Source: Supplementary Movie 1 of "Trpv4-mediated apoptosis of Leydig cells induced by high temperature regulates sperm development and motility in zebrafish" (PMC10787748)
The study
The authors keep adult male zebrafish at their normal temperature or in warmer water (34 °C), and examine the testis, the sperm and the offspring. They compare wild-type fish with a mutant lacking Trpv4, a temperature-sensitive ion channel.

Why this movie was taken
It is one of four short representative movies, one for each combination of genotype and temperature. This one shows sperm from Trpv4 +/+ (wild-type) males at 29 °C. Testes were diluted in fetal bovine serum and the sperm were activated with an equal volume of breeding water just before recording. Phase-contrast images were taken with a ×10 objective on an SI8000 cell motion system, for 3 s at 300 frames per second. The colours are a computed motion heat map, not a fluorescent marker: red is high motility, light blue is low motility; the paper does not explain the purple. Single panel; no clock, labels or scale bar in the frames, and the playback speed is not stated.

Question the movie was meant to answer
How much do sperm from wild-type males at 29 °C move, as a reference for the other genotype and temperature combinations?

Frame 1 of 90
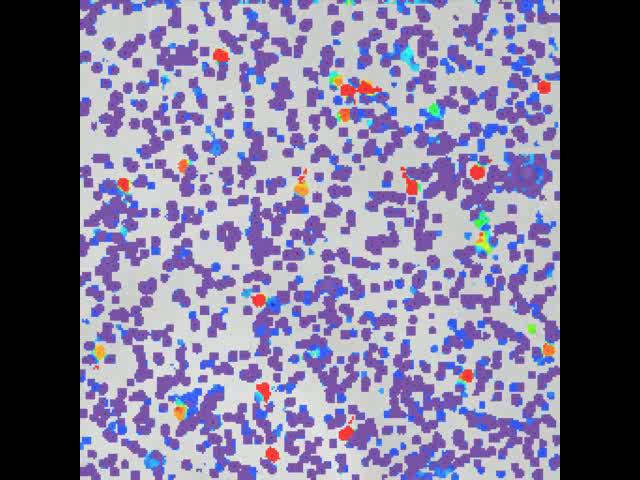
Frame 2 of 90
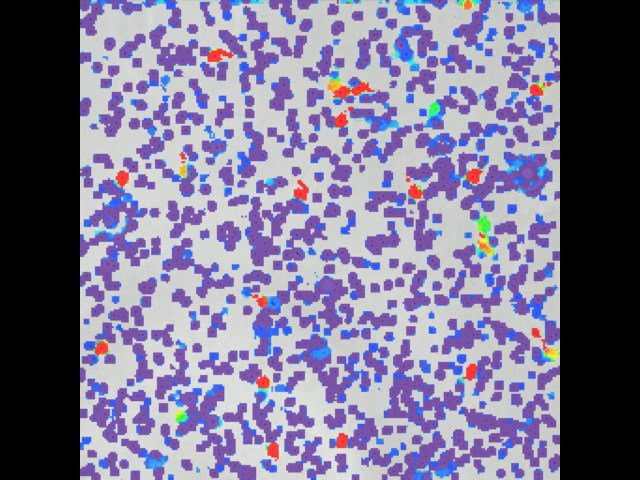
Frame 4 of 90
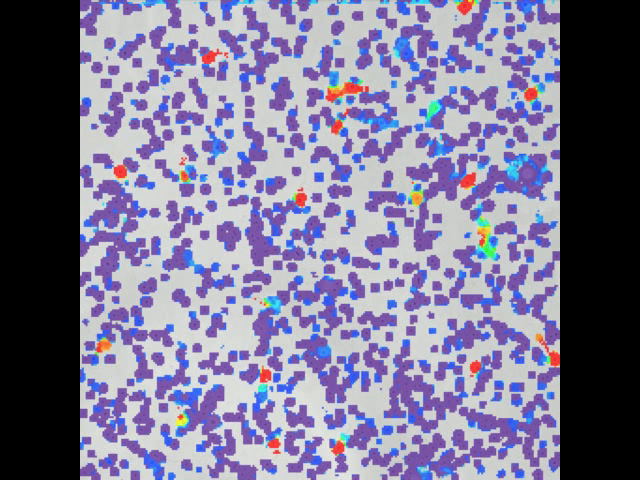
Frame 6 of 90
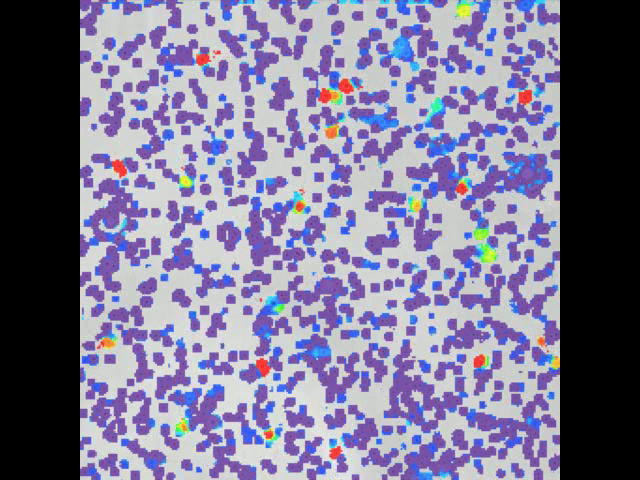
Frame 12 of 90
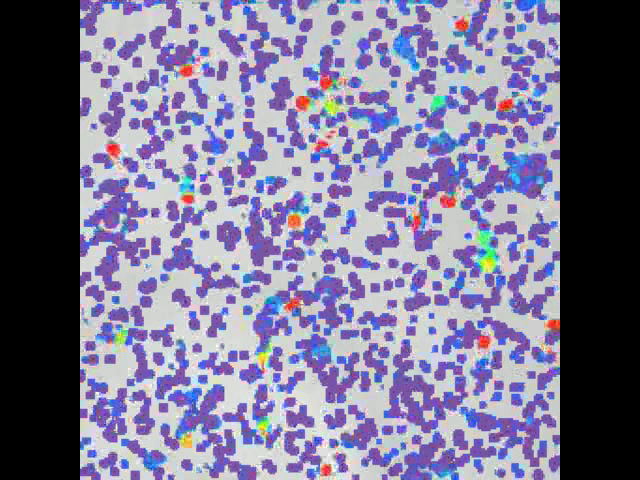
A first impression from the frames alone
One sperm swims a closed circle and starts a second lap on nearly the same track. Seen: followed sheet by sheet, this sperm goes up and right (frames 1-12), left (about 16-24), down (about 28-36), right (about 41-51) and up again beside the slow pair (about 54-61). It then goes left and down once more (about 66-90), revisiting its frame 24 position near frame 77 and its frame 34 position near frame 87-90. The circle is about five mapped cell widths across and one lap takes about 54 frames, roughly 1.8 s if the 90 frames span 3 s. The notes treated it as three separate actors (a free swimmer, one of a passing pair, and the visitor) and called paths nearly straight. Established: in zebrafish sperm, raised Ca2+ makes the beat asymmetric and paths curved (PMC11178939), and sperm first swim in tight circles (PMC8229466). Inference: a stable circle through at least two encounters means a constant beat asymmetry, perhaps a sustained Ca2+ level in that cell. Identity is least certain at the crossings near frames 39-44 and 77-82.

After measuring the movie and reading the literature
One circling sperm, already drawn in the figure
One wild-type zebrafish sperm in this movie swims about one and a half to one and three quarter laps of a circle roughly 60 micrometres wide, but the source paper's own track figure already draws this circle and circular tracks are ordinary for zebrafish sperm.

Two things cannot be tested here: the 300 fps phase images are not supplied, and neither flagellum nor calcium is visible. So the path can be checked, but not its cause.

A sperm in the lower right of this wild-type movie swims in a circle, and the first reader was right to join three apparent actors into one cell. I followed 1 cell by hand on the frames with new content, since every second frame is a near-copy. By frame 74 its heading has turned 513 degrees, 28 of 33 steps in the same direction. To frame 88 it covers about 1.8 laps at about 50 frames each, with a radius near 26 pixels. From the bar in Fig. 4b, read by eye, the circle is about 60 um across.

Could it be stitched from different cells? Extrapolating each sperm from before each of three meetings favours passing through in 3 of 3. At the first, both sperm remain separate blobs, and the errors are 3-5 pixels against 27-33 for an exchange. At the second and third they merge, and the circler is predicted only to about 10 pixels, so identity is inferred there. If the last meeting were a mutual turn-back, about 1.4 laps would remain.

Some measurements go against the reader's wording. The second lap coincides within 3.5 pixels on the left, but runs mostly 5-10 pixels outside on the right and top. The radius is tighter in frames 20-38 (22.8 pixels) than before or after (about 28), beyond position noise. So the bias to one side lasts, but its strength varies by about 20%. A constant calcium level is therefore untested, and not specially favoured over fixed asymmetry or swimming near the glass. My automatic tracker lost this circle, so its zero counts mean little.

The finding is not new. Fig. 4b plots 3 s tracks for this field and shows the same circle, the straight track through it and the short slow-pair line; Supplementary Fig. 10c appears to repeat the panel. Circles and arcs also fill other 29 degree samples in Fig. 4e and Supplementary Fig. 9b. The text describes small circles after 34 degrees, and movie 2 gave 10 loop segments. Independently, PMC8229466 reports circular tracks of about 60 um for most zebrafish sperm soon after activation. Only this cell's numbers are left as new.

So this is a real, ordinary circling sperm, already drawn by the authors.

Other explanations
Swapped identity at frames 38-44: about 2%. Against: blobs stay resolved and swap errors are 27-33 px against 3-5 px.
Swap with the slow pair at frames 58-64: about 3%. Against: the pair keeps its slow downward drift; error 38.5 against 10.2 px.
Mutual turn-back at frames 76-80: about 8%. For: one merged blob. Against: errors 22.8 and 25.2 against 9.7 and 2.4 px. About 1.4 laps remain even then.
Heat-map or video artefact: under 2%. Half of the frames are repeats, but the circle is also in the track image on phase contrast.
Cause of the turn: sustained Ca2+, fixed structural beat asymmetry, or swimming near glass. Not separable here.

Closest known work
Nearest: PMC10787748 (opened, source paper), same field and same circle in Fig. 4b. Left as new: only the numbers for this one cell (radius, lap time, offset of the second lap), with no new biology.
PMC8229466 (opened): most zebrafish sperm describe circular tracks of about 60 um at 5-15 s after activation, larger circles later. Same species and about the same size; it also reports a three-dimensional beat with rotation, not visible here.
PMC11178939 (opened): Ca2+ makes the beat of demembranated zebrafish sperm asymmetric, and it cites uncaged Ca2+ giving curved paths. It does not show raised Ca2+ in an unstimulated circler.
PMC4354980, PMC8249298 (not opened, abstracts): asymmetric planar beat gives circular paths.

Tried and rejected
The automatic linker found loops in movie 2 but broke this circle, so positions were linked by hand. Exchange at each of three meetings was tested by extrapolation and disfavoured. 'Constant radius' and 'turning direction never changes' from my first version are narrowed: sections differ beyond 1 px noise, and 28 of 33 steps turn one way. A second lap exactly on the first is rejected.

